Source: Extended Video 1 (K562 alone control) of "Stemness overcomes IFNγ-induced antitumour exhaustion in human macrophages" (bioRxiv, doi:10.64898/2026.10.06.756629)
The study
The authors make macrophages from human induced pluripotent stem cells, either wild-type or lacking the transcription factors MAFB and MAF, stimulate them with IFNγ, and test their activity against tumour cells in culture and in mice.

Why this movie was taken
It is the control without macrophages for a cytotoxicity assay; companion videos show K562 cells with wild-type or with double-knockout macrophages. Only K562 cells (human chronic myelogenous leukaemia line, grown in suspension) are filmed, in a 96-well plate in an Incucyte SX5 live-cell imager. They carry a near-infrared label (Incucyte Nuclight NIR) used to count tumour cells. The blue overlay on the grey transmitted-light image is presumably this label; the paper does not state the display colour. Single panel. The printed clock runs from 0 to 24 h over 26 frames, so about one frame per hour. Scale bar 200 µm; printed field 0.88 x 0.65 mm.

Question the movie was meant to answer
What happens to the number and appearance of labelled K562 cells over one day when no macrophages are present?

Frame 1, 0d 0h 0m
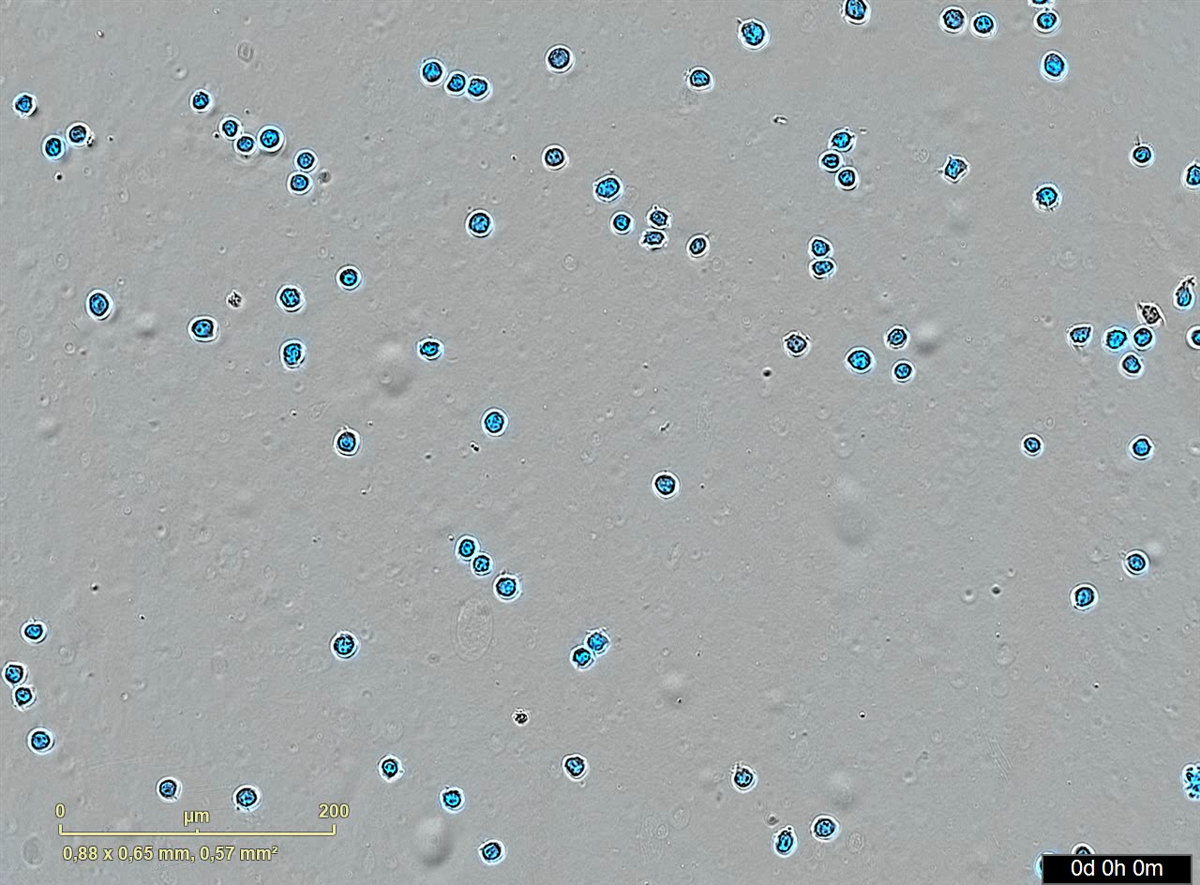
K562 cells are leukaemic blasts driven by the BCR-ABL fusion kinase, whose constant signalling keeps them dividing and surviving without normal growth-factor control. They grow in suspension, so here they have settled on the well floor without spreading, and in other cultures they double in roughly a day. Nuclight reporters are normally confined to the nucleus, and the label fills the centre of most cells inside a thin unlabelled rim, as expected of blasts with a large nucleus and little cytoplasm. Each labelled body can therefore be counted as one tumour cell that still holds its reporter.

With no macrophages to engulf or kill them, the cells should reveal their own balance of division and spontaneous death, the baseline for judging killing in the companion wells.

The population starts sparse and mostly healthy: roughly 80 cells, most round, smooth-edged and labelled, with ample space to grow. Pairs and short chains may be recent daughters or cells that settled together; one frame cannot tell. A few cells bear small surface protrusions or angular outlines, which living K562 can also show. A few small, granular bodies with little or no label are probably cells that died before filming, so some background death is already present.

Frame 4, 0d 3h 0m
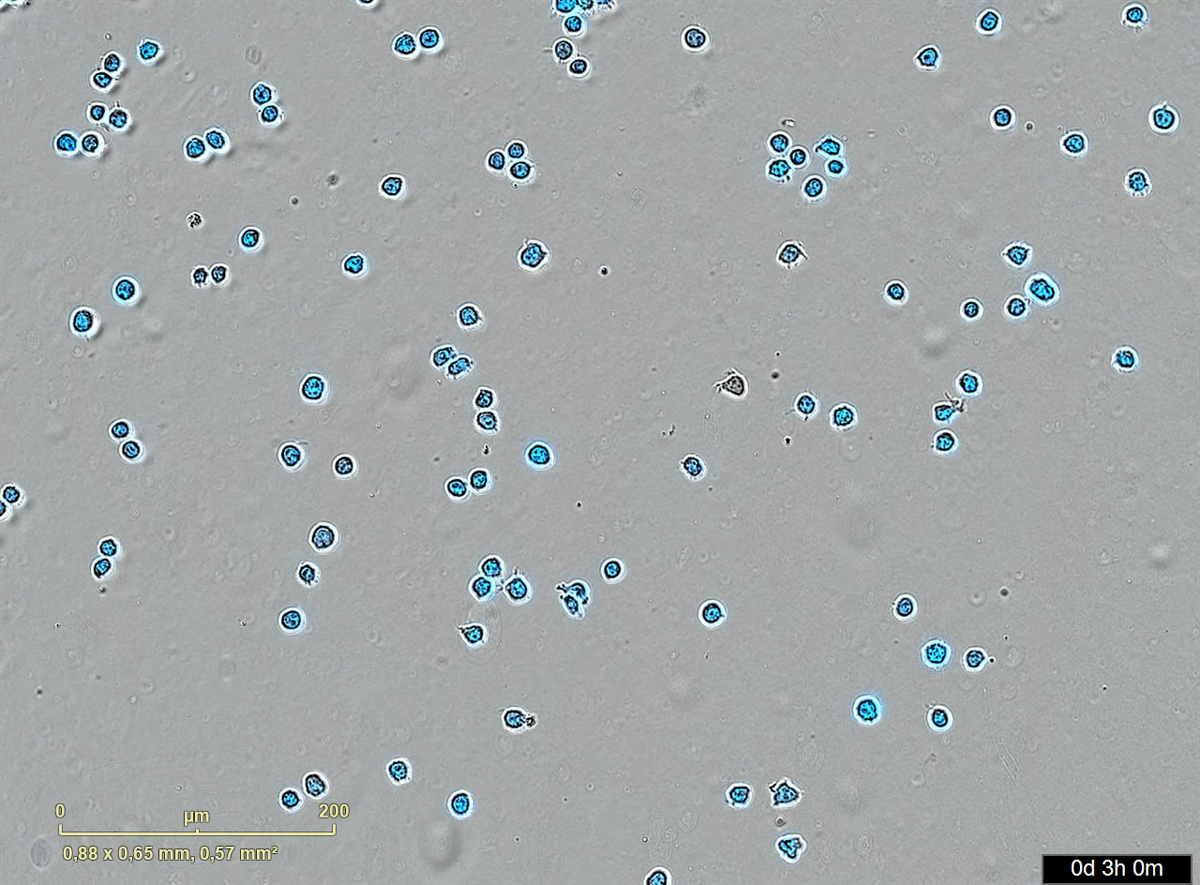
The K562 population is holding its own and probably already dividing: about 100 cells are in view against roughly 80 at the start, nearly all still labelled. A one-day doubling would add only 7 or 8 cells in three hours, so division cannot explain the whole rise. The cells barely grip the well floor and shift tens of micrometres or more between hourly frames while fixed debris stays put, so medium currents probably carry some in and out of view.

The best candidate division is at upper left. An enlarged cell beside a small pair has pale label spread through most of its body at 1 h; by 2 h two similar labelled cells sit in almost the same place, still touching at 3 h. Drift leaves the parentage inferred, but this is the course expected if the nuclear envelope breaks down, releases the reporter and re-forms in two daughters.

Several cells have become angular or carry tufts of fine processes, yet keep their label, so this probably reflects active membrane rather than death. One intact but unlabelled cell may have lost its reporter or never expressed it well. A small dead body has stayed in place while a labelled cell came to lie against it, so that contact is not fresh fragmentation. There is no wave of death.

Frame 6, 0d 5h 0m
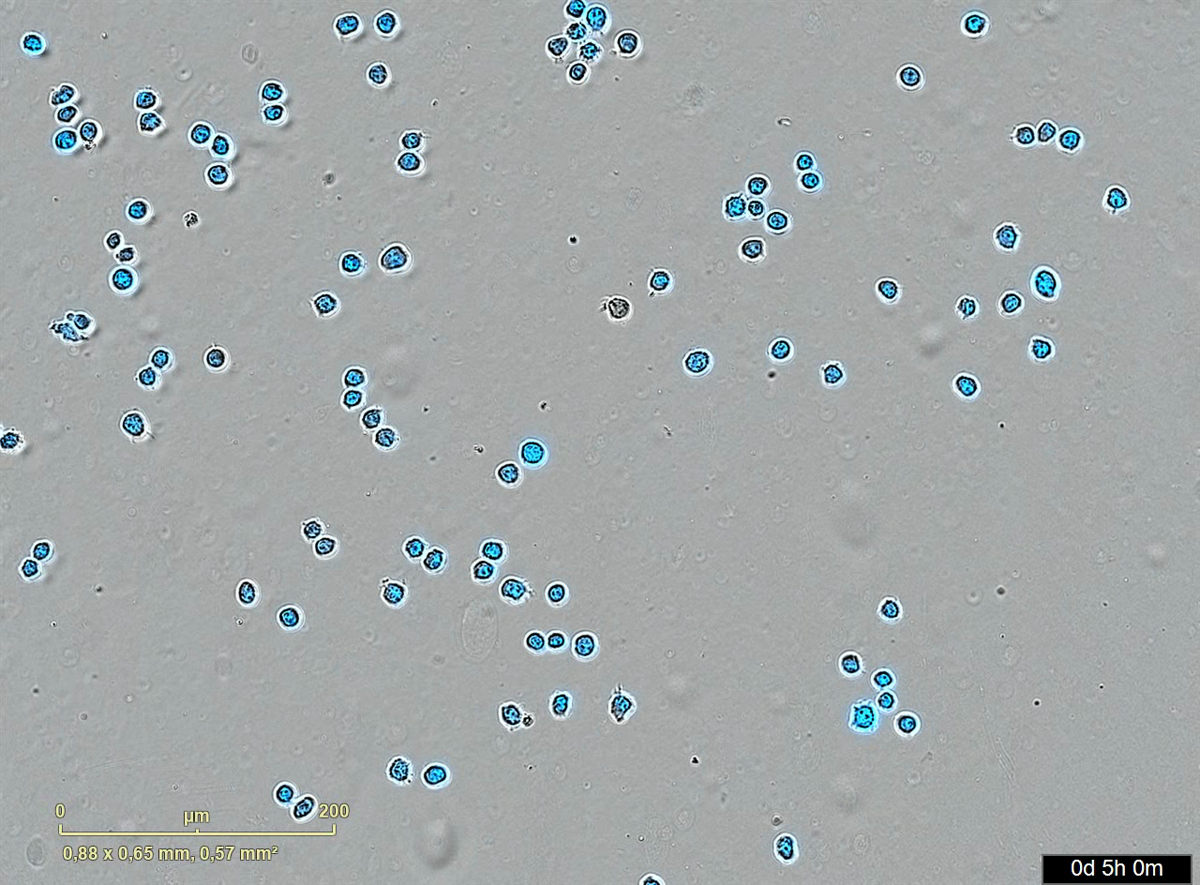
The K562 population is holding steady: about 100 intact cells remain in view, nearly all labelled, with no new wave of death. Two hours would add only about six cells at a one-day doubling, and exchange across the field edges could hide that.

A candidate division is in the sparse lower cluster, where a large, strongly labelled cell gives way within an hour to two small touching ones, though drift leaves their parentage unproven. At upper left, a large, smooth, labelled cell becomes by 5 h a ragged body with blebs and two parts, still labelled, while its neighbour hardly moves. It could be dividing or starting to die. A brighter cell in the lower cluster goes from smooth to spiky and angular while keeping its label, so this is probably membrane activity, though early damage is possible.

Neighbouring cells, including the unlabelled one, drift together by up to about 100 µm, supporting passive transport by currents; others barely move, probably because they adhere weakly. The unlabelled cell stays intact, which favours reporter loss over death. One labelled cell touches a small dead body and then moves past, leaving it uneaten, as expected without phagocytes.

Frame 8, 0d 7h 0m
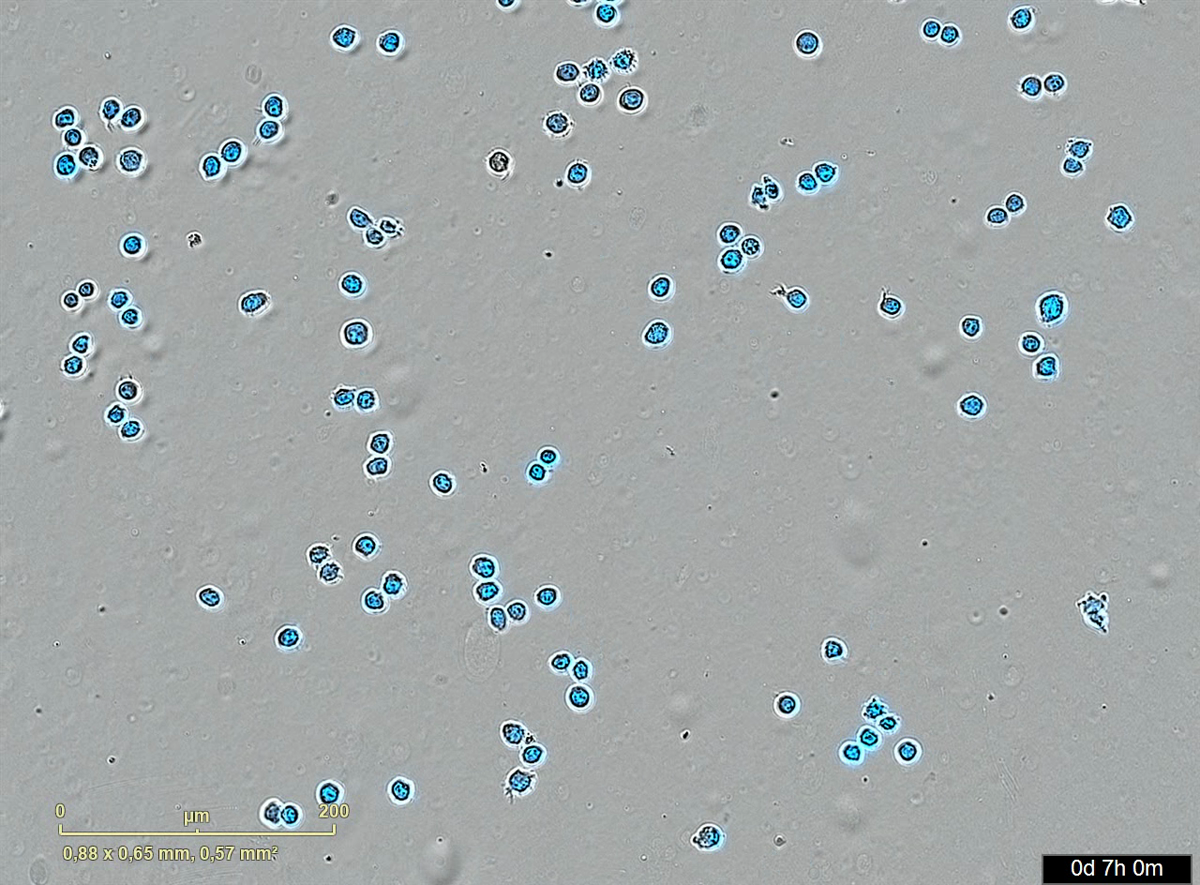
The K562 cells are dividing: two strongly labelled, enlarged cells each become two smaller labelled cells within the first hour. One, smooth and round near the middle of the field, leaves a touching pair in its place that drifts but stays together at 7 h. The other is the bright, spiky cell in the lower cluster. That cluster goes from six cells to seven and stays at seven. Its successful division argues against the early damage suggested earlier, so a ragged outline alone does not mark a dying cell.

The ragged body at upper left supports this: two labelled cells lie in its place at 6 h and are smooth at 7 h, so it was probably dividing. An enlarged, bright cell just above it also appears to give way to two by 7 h.

Both daughters inherit the label, as expected if the reporter is shared out when the nucleus re-forms. Rounding and a label filling the cell probably reflect mitosis, but hourly frames miss spindle and cleavage. Another large, bright cell, at the right, remains undivided.

The population is still just over 100, so drift can mask these small gains. A ragged, weakly labelled body now present toward one side may be dying, but probably drifted in. The unlabelled cell stays intact as it drifts.

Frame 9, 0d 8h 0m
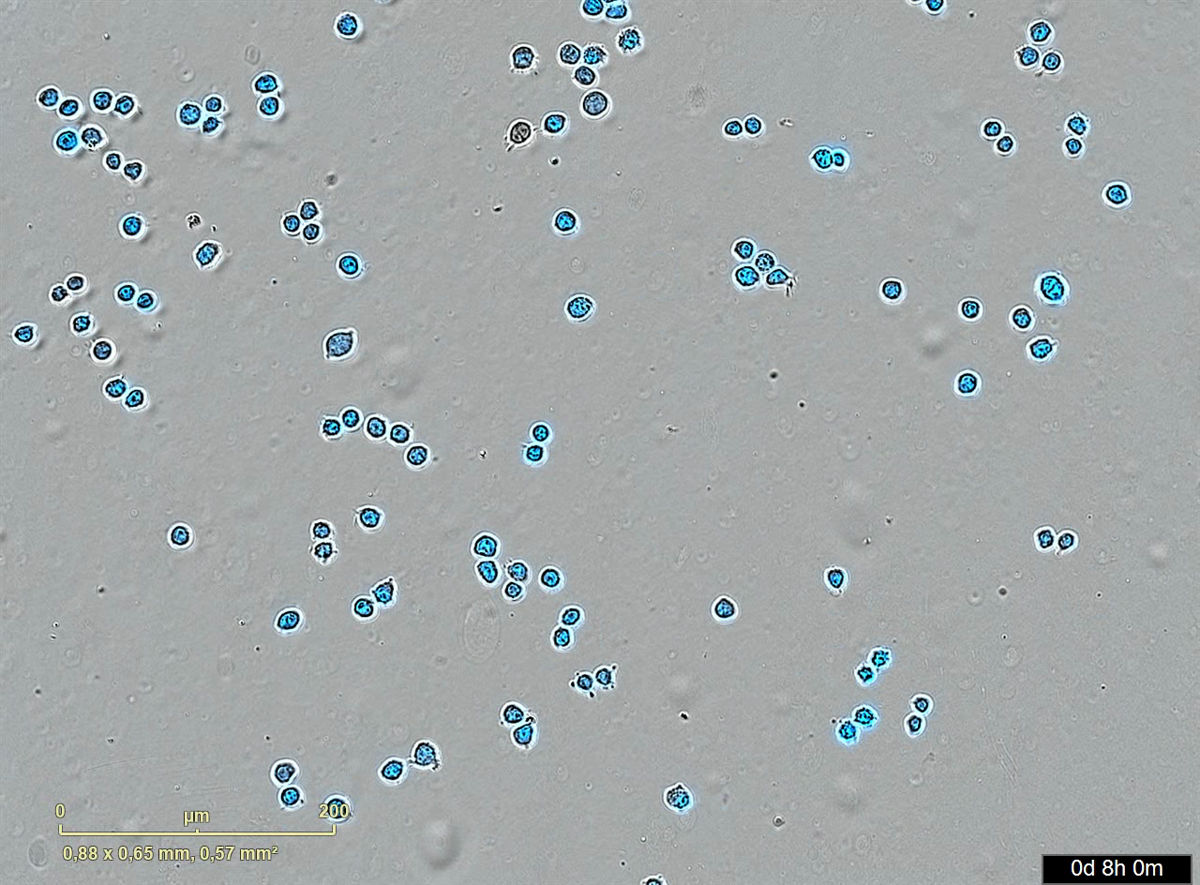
K562 cells keep dividing while the population stays viable. In the lower-right cluster, seven cells become eight: the lone round cell is probably replaced by two small, touching, labelled cells. A large round cell near the lower middle also appears to give way to a small pair ringed by blebs, and an upper-left pair becomes one larger and two smaller cells. Drift leaves each parentage inferred, but larger cells giving way to small labelled pairs fits cytokinesis better than chance meetings.

The ragged body I suggested might be dying is better read as a dividing or recently divided cell: an intact, smoother pair now lies nearby, displaced as its neighbours are. Another ragged pair has also smoothed out. Blebbing during mitotic exit, driven by cortical actomyosin contraction, is known in other cells and could explain this reversible roughness.

The large, bright cell at the right is rounder but undivided. The unlabelled cell remains intact. The total is still just over 100, since drift across the field edges can mask a few births.

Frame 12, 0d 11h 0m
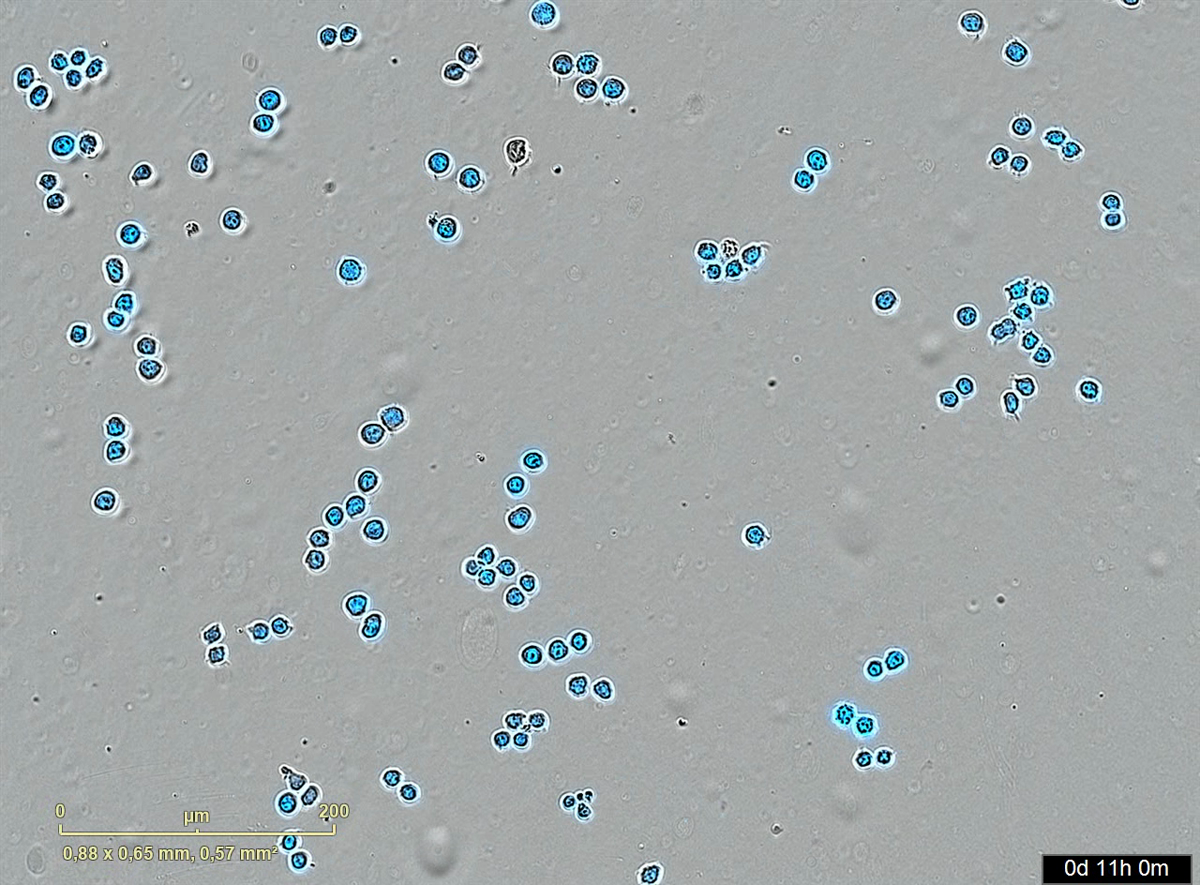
The K562 population is expanding by division: about 107 cells at 8 h have become roughly 117, close to what a one-day doubling predicts, though drift still contributes.

The clearest case is a touching pair near the lower middle, where one cell divides within the first hour and its partner by the next, leaving four labelled cells. A lone cell near the right edge elongates with a ragged outline at 10 h and is two smooth cells at 11 h, supporting transient blebbing during division. The long-undivided large, bright cell becomes lobed at 10 h, then gives way to two or possibly three bright, spiky cells; crowding hides whether it split unequally.

Some losses accompany growth. In the central cluster, one cell turns granular and nearly unlabelled, probably spontaneous death. Another cell, near the bottom, yields small bodies and fragments, perhaps a failed division. The unlabelled cell is now irregular, so my reporter-loss reading is less secure.

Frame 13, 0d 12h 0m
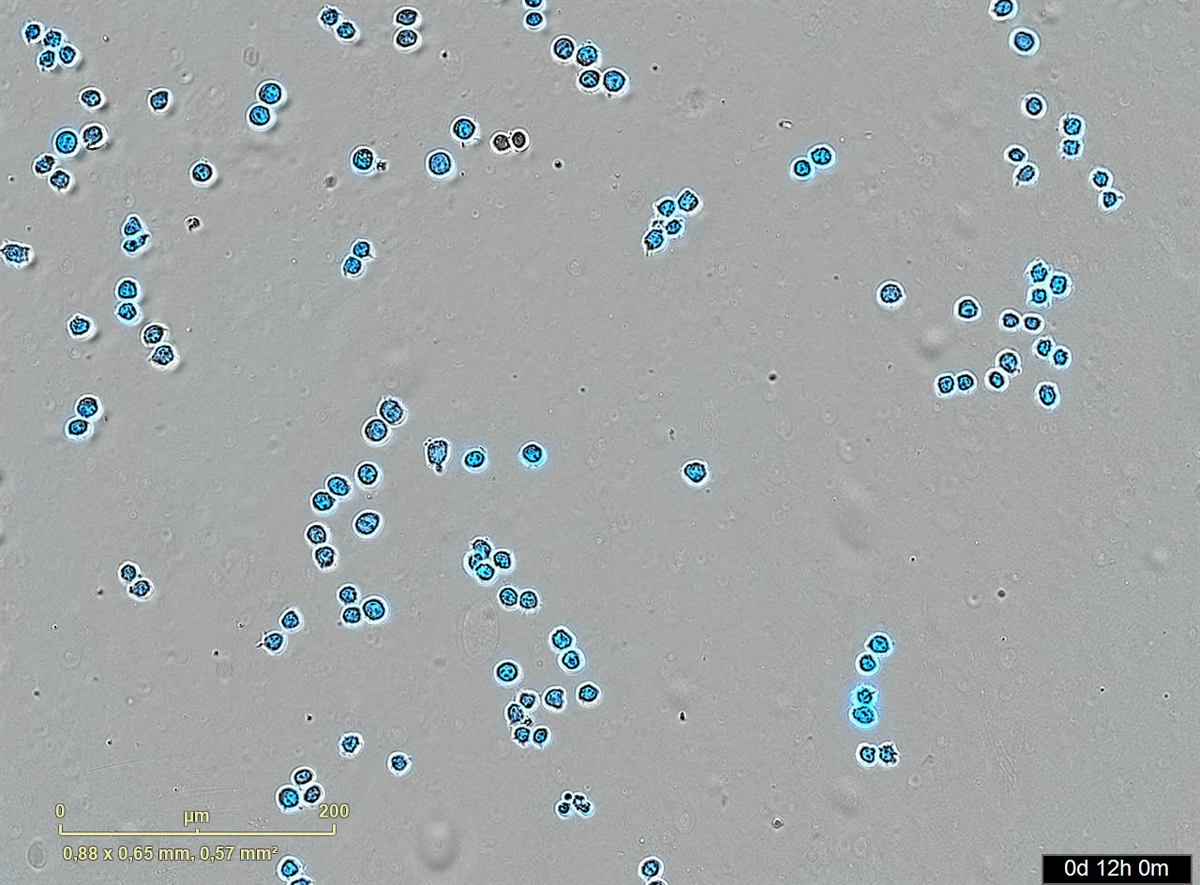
K562 division continues, and it now includes the unlabelled cell: the irregular cell is replaced by two small, smooth, touching, unlabelled cells, almost certainly its daughters. Its rough outline at 11 h was therefore probably mitotic. This restores the reading of a living cell with little or no reporter expression, a state its progeny appear to inherit, so a label-only count would miss this lineage.

Among labelled cells, a large, round, isolated one gives way to a touching pair. In the lower left-centre, two large cells become one large and two small. The lobed body in the right-hand cluster is probably now two small cells, evidence that it was still dividing at 11 h.

The granular cell in the central cluster has shrunk to a small remnant among four intact labelled cells, supporting death and breakup without engulfment. The fragmented bodies near the bottom have not recovered. A blebbing, faintly labelled cell left of centre could be dividing or dying. Intact cells still number just under 120, since losses and drift can mask a few births.

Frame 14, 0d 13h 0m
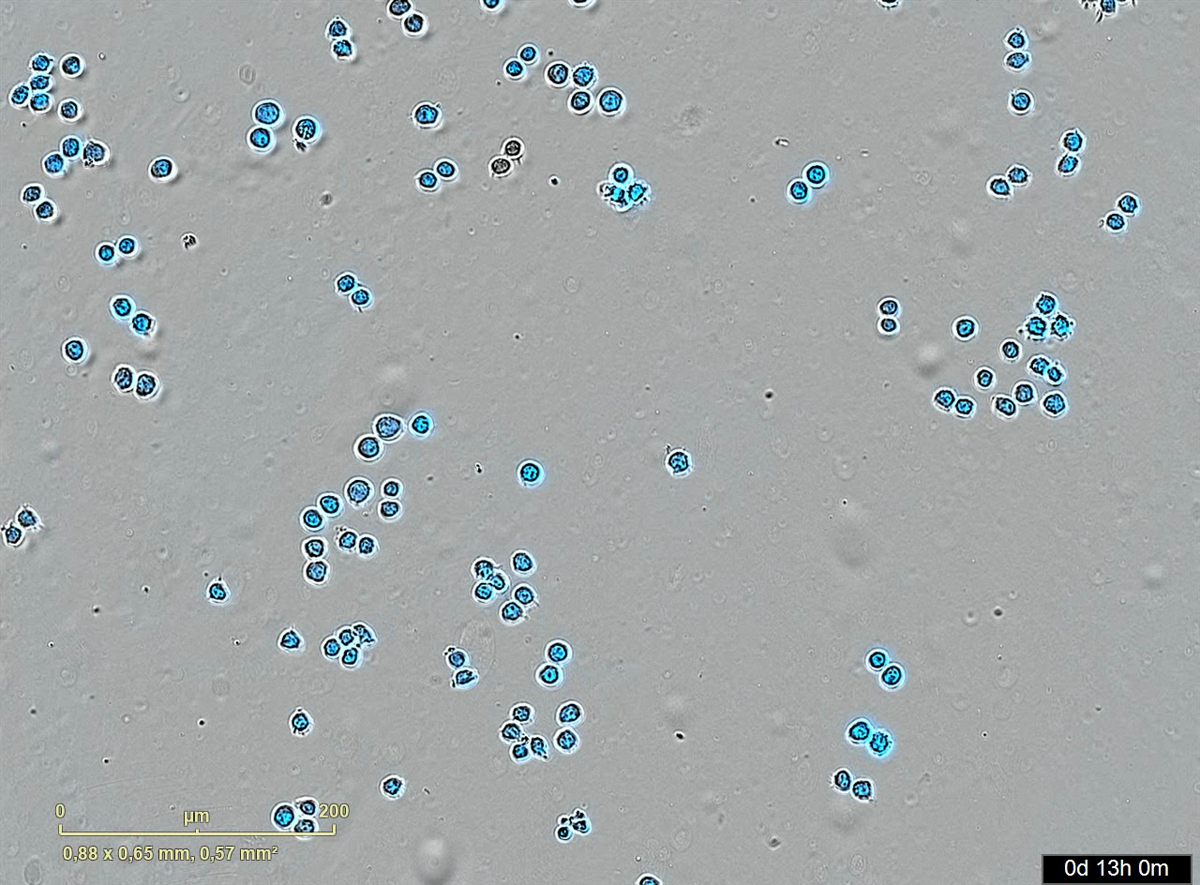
The K562 population is still expanding, with three or four divisions in this hour, about what some 120 cells doubling daily should give. Intact cells edge up to the low 120s from just under 120; exchange across the field edges still blurs the count. The cleanest case is the isolated round cell just left of the right-hand cluster, which becomes two small, smooth, touching cells. Another large cell at upper left is replaced by two smaller ones beside its old neighbour, and in the lower left-centre a trio becomes four as its large member probably divides. Both daughters keep the label.

The blebbing, faintly labelled cell left of centre is no longer recognisable. A small intact pair lies nearby, which favours division over death, but drift makes the match uncertain.

The unlabelled daughters stay intact and touching, strengthening the reading of a viable lineage without reporter. The remnant in the central cluster and the fragments near the bottom persist uncleared, as expected without phagocytes, and there is no wave of new death.

